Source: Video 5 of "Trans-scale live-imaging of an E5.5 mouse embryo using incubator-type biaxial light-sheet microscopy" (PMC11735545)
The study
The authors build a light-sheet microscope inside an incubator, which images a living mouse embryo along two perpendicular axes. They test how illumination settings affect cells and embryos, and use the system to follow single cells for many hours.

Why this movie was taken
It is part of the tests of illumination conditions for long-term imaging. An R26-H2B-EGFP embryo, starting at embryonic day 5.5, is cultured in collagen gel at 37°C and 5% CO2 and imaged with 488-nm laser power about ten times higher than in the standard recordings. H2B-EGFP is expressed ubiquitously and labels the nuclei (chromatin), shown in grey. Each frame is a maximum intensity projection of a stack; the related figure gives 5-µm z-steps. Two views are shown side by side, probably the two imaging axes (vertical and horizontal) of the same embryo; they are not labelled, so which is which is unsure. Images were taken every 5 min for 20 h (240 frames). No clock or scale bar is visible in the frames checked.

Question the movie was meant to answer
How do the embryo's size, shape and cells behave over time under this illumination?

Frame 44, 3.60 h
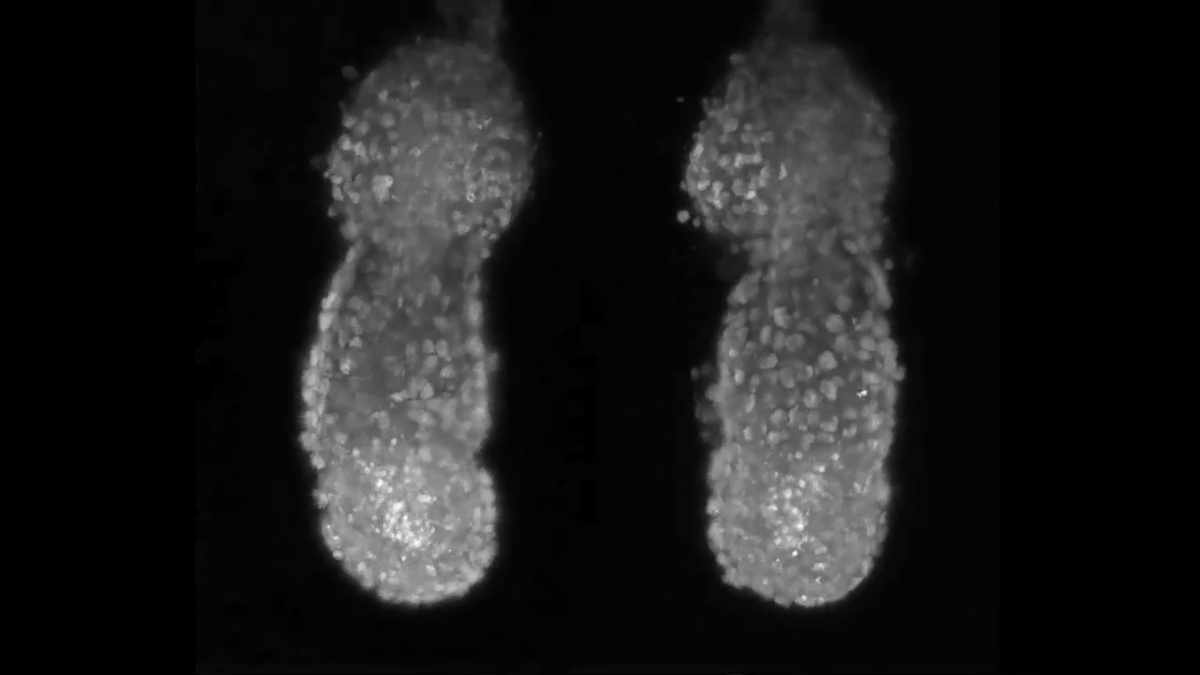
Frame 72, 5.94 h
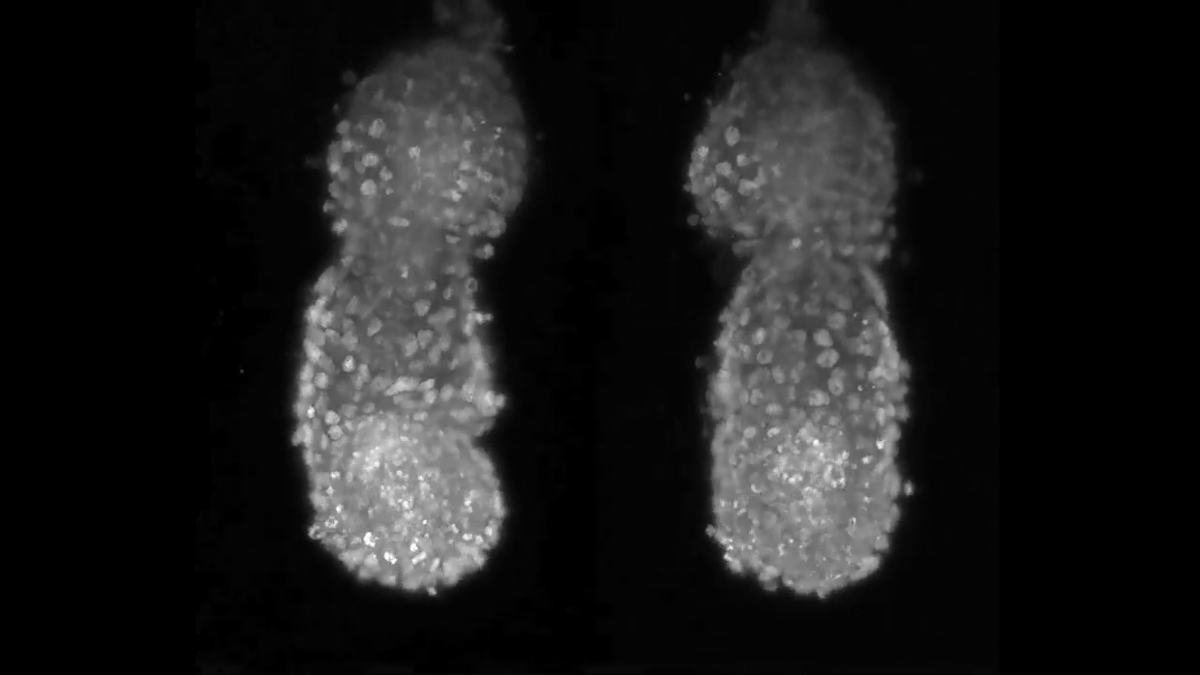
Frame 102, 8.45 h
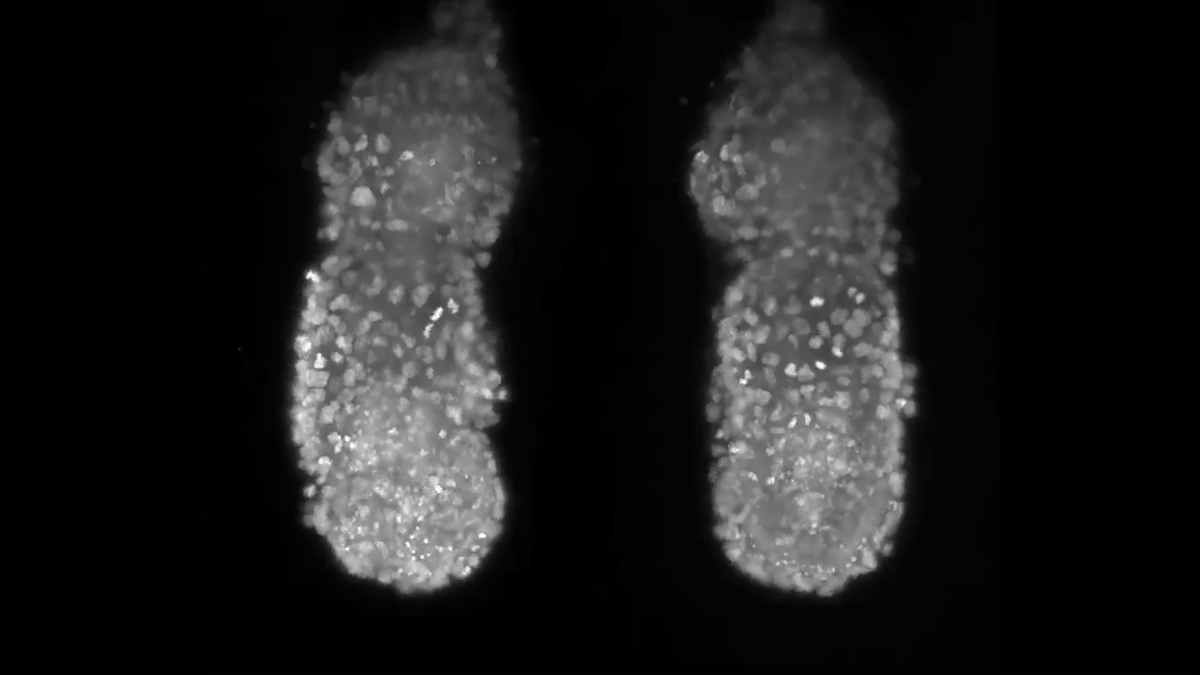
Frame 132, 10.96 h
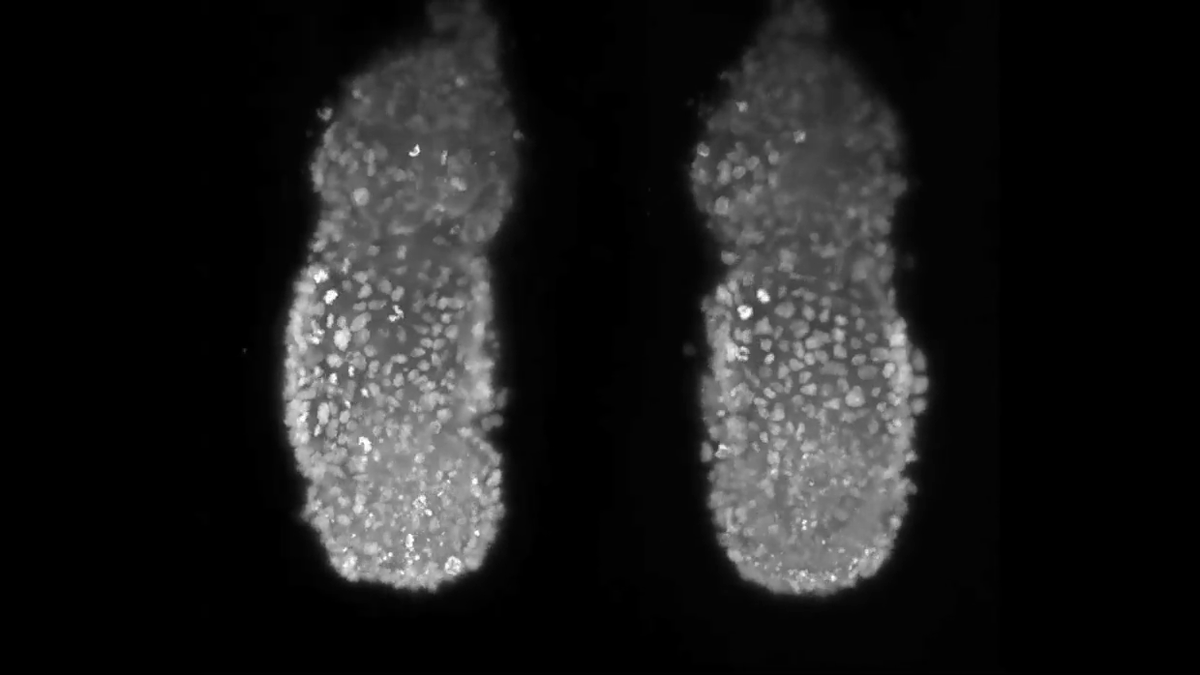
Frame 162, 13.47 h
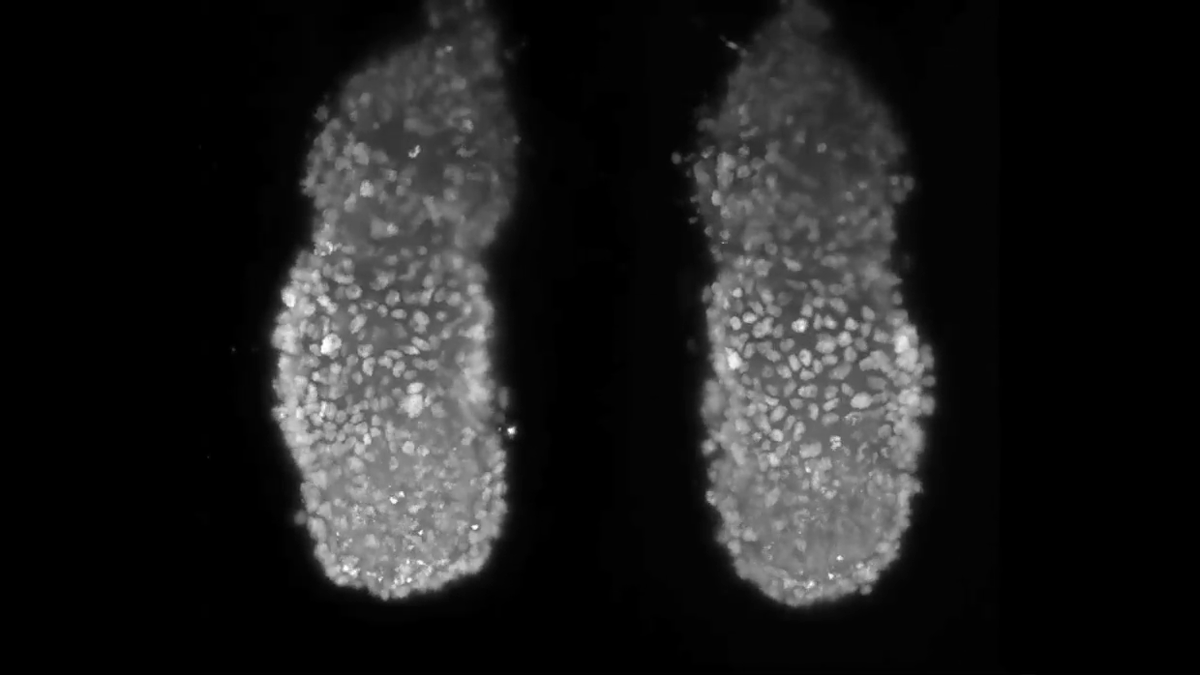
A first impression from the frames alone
Endoderm mitoses sweep from distal to proximal after a quiet gap. Frames show few clear endoderm mitoses between about 1.4 and 4.8 h. Condensed rings and bars then appear round the distal cup (5.1-6.3 h), at the flanks and border (6.8-8 h), and over the extraembryonic part (8.4-11.4 h), followed by small daughter nuclei. Coordinated division of embryonic visceral endoderm around E5.5 is known. A sweep continuing into extraembryonic endoderm, in an embryo whose inner layers are dying, is not explained by the background. Inference: a light-induced G2 delay may be released region by region, or a signal from the recovering epiblast may spread proximally, or this is the normal schedule made visible.

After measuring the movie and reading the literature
Few outer-layer divisions, then a burst
In one mouse embryo filmed under strong laser light, almost no outer-layer cells were seen dividing for about five hours and then many divided, on average somewhat earlier around the embryo proper than over the supporting tissue; whether the light caused this is untested.

What cannot be settled comes first. There is one high-power embryo, no cell-cycle marker and no 3D data, so the cause is untested. The order of divisions is weak, and a trend in the same direction appears in the normal-power embryo.

The visceral endoderm is the outer cell layer of the E5.5 mouse embryo. The first reader saw its divisions stop and then restart in a sweep from the tip upward.

The quiet period and the burst hold up. Condensed plates, rings and separating daughters are obvious from about 5 h, while sharp, undivided nuclei fill the layer at 2-5 h. In shuffled scoring with position and time hidden, verified mitoses away from the tip numbered 0 at 1.4-4.8 h, then 24 and 40 in the next two equal intervals. A full census of the quiet hours at a lower threshold, mixed with decoys from the burst, found clear mitoses in 3 of 55 candidates against 31 of 74. So divisions were few, not absent. They were already few at 0.3-1.4 h (1 of 15), so a stop was never watched. In a normal-power embryo, 7 of 37 scored mitoses fell in the same hours, against 0 of 64 here; but its rate also rose later.

The sweep is only partly there. Median division time was 7.2 h below the approximate epiblast border (n=21) and 9.0 h above it (n=45), p=0.006. This weakens when the border or window moves, neither view is significant alone, and there is no gradient inside the embryonic part. Rejected candidates also correlate with position. At a matched threshold, the normal-power embryo shows medians of 5.2 and 8.6 h (p=0.046), although its counts include epiblast. The offset may therefore be ordinary. That the distal cup is first rests on 7 mitoses.

I still lean towards a light-induced delay before mitosis followed by a partly synchronous release (about 50%). It fits the timing of epiblast death, and nuclei seem to enlarge early, but that measure is noisy and differs between views. The main rival (about 35%) is the normal schedule: coordinated bursts in this layer are published for healthy embryos (PMC6553843).

The source paper reports arrested growth, shrinkage and debris, and Fig 4C ends at 5 h, just as the burst begins. What would be new is a quiet period and burst in damaged visceral endoderm including its extraembryonic part. It needs several embryos at both powers, 3D counts and a cell-cycle reporter.

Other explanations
(1) Normal, partly synchronous schedule, about 35%. For: coordinated bursts in embryonic visceral endoderm lasting about 4 h and periodic fluctuations are published for healthy embryos (PMC6553843); Video 3 also shows a rise after 4.8 h and a same-direction order at the stricter threshold (p=0.046). Against: Video 3 has divisions during the quiet hours (7 of 37 vs 0 of 64). One embryo each, so embryo stage alone could differ.
(2) Detection or debris artefact, about 10% for the whole pattern, more for the order alone. For: rejected candidates also correlate with position; distal zone obscured. Against, for the gap: a lower-threshold census with blind decoys still finds few mitoses (3 of 55 vs 31 of 74), and nuclei are sharp at 2-5 h.
(3) Signal spreading proximally from the epiblast, about 5%: predicts a gradient inside each compartment; none in the embryonic part (rho -0.08, n=21), doubtful in the extraembryonic part (rho 0.27, p=0.07, n=45).

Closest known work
PMC6553843 (opened) is nearest: concerted divisions in embryonic visceral endoderm at E5.0-E5.5 by FUCCI imaging, 36.5% fall in S/G2/M cells within 4 h (n=5), stronger posteriorly; also a reversible G2/M inhibitor. Same: tissue, stage, clustered divisions. Left as new: a quiet period before the burst in a light-damaged embryo, the inclusion of extraembryonic endoderm, and a possible embryonic-before-extraembryonic offset; in the passages read these are absent.
PMC8718804 (passages opened): blue light in PC3 cells; lengthened mitosis neither concluded nor excluded.
PMC10620154 (abstract only): strong light prolongs mitosis itself in human cells, not a wait before it.
PMC7564076 (abstract only): recovery from the G2 checkpoint in cultured cells; the general mechanism is well known.
From memory, unverified: irradiated early mouse embryos show epiblast apoptosis with extraembryonic arrest; two searches did not find it.

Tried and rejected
Fully automatic detection: order modest (rho 0.18-0.30 in 4.8-11.5 h; one of four view/threshold settings not significant, p=0.08), many detections were edges or debris. Continuous wave: no gradient inside the embryonic part. Distal cup as starting point: 7 events. Nuclear area as a G2 sign: noisy and inconsistent between views. My first statement that the normal embryo has no position-time order was too strong and used all times; in the matched window a same-direction trend appears. My first 'no mitoses in the gap' becomes 3 clear ones in the full census. A check gave no output and a check was a syntax error; both were redone. One observer; background texture could hint at region.

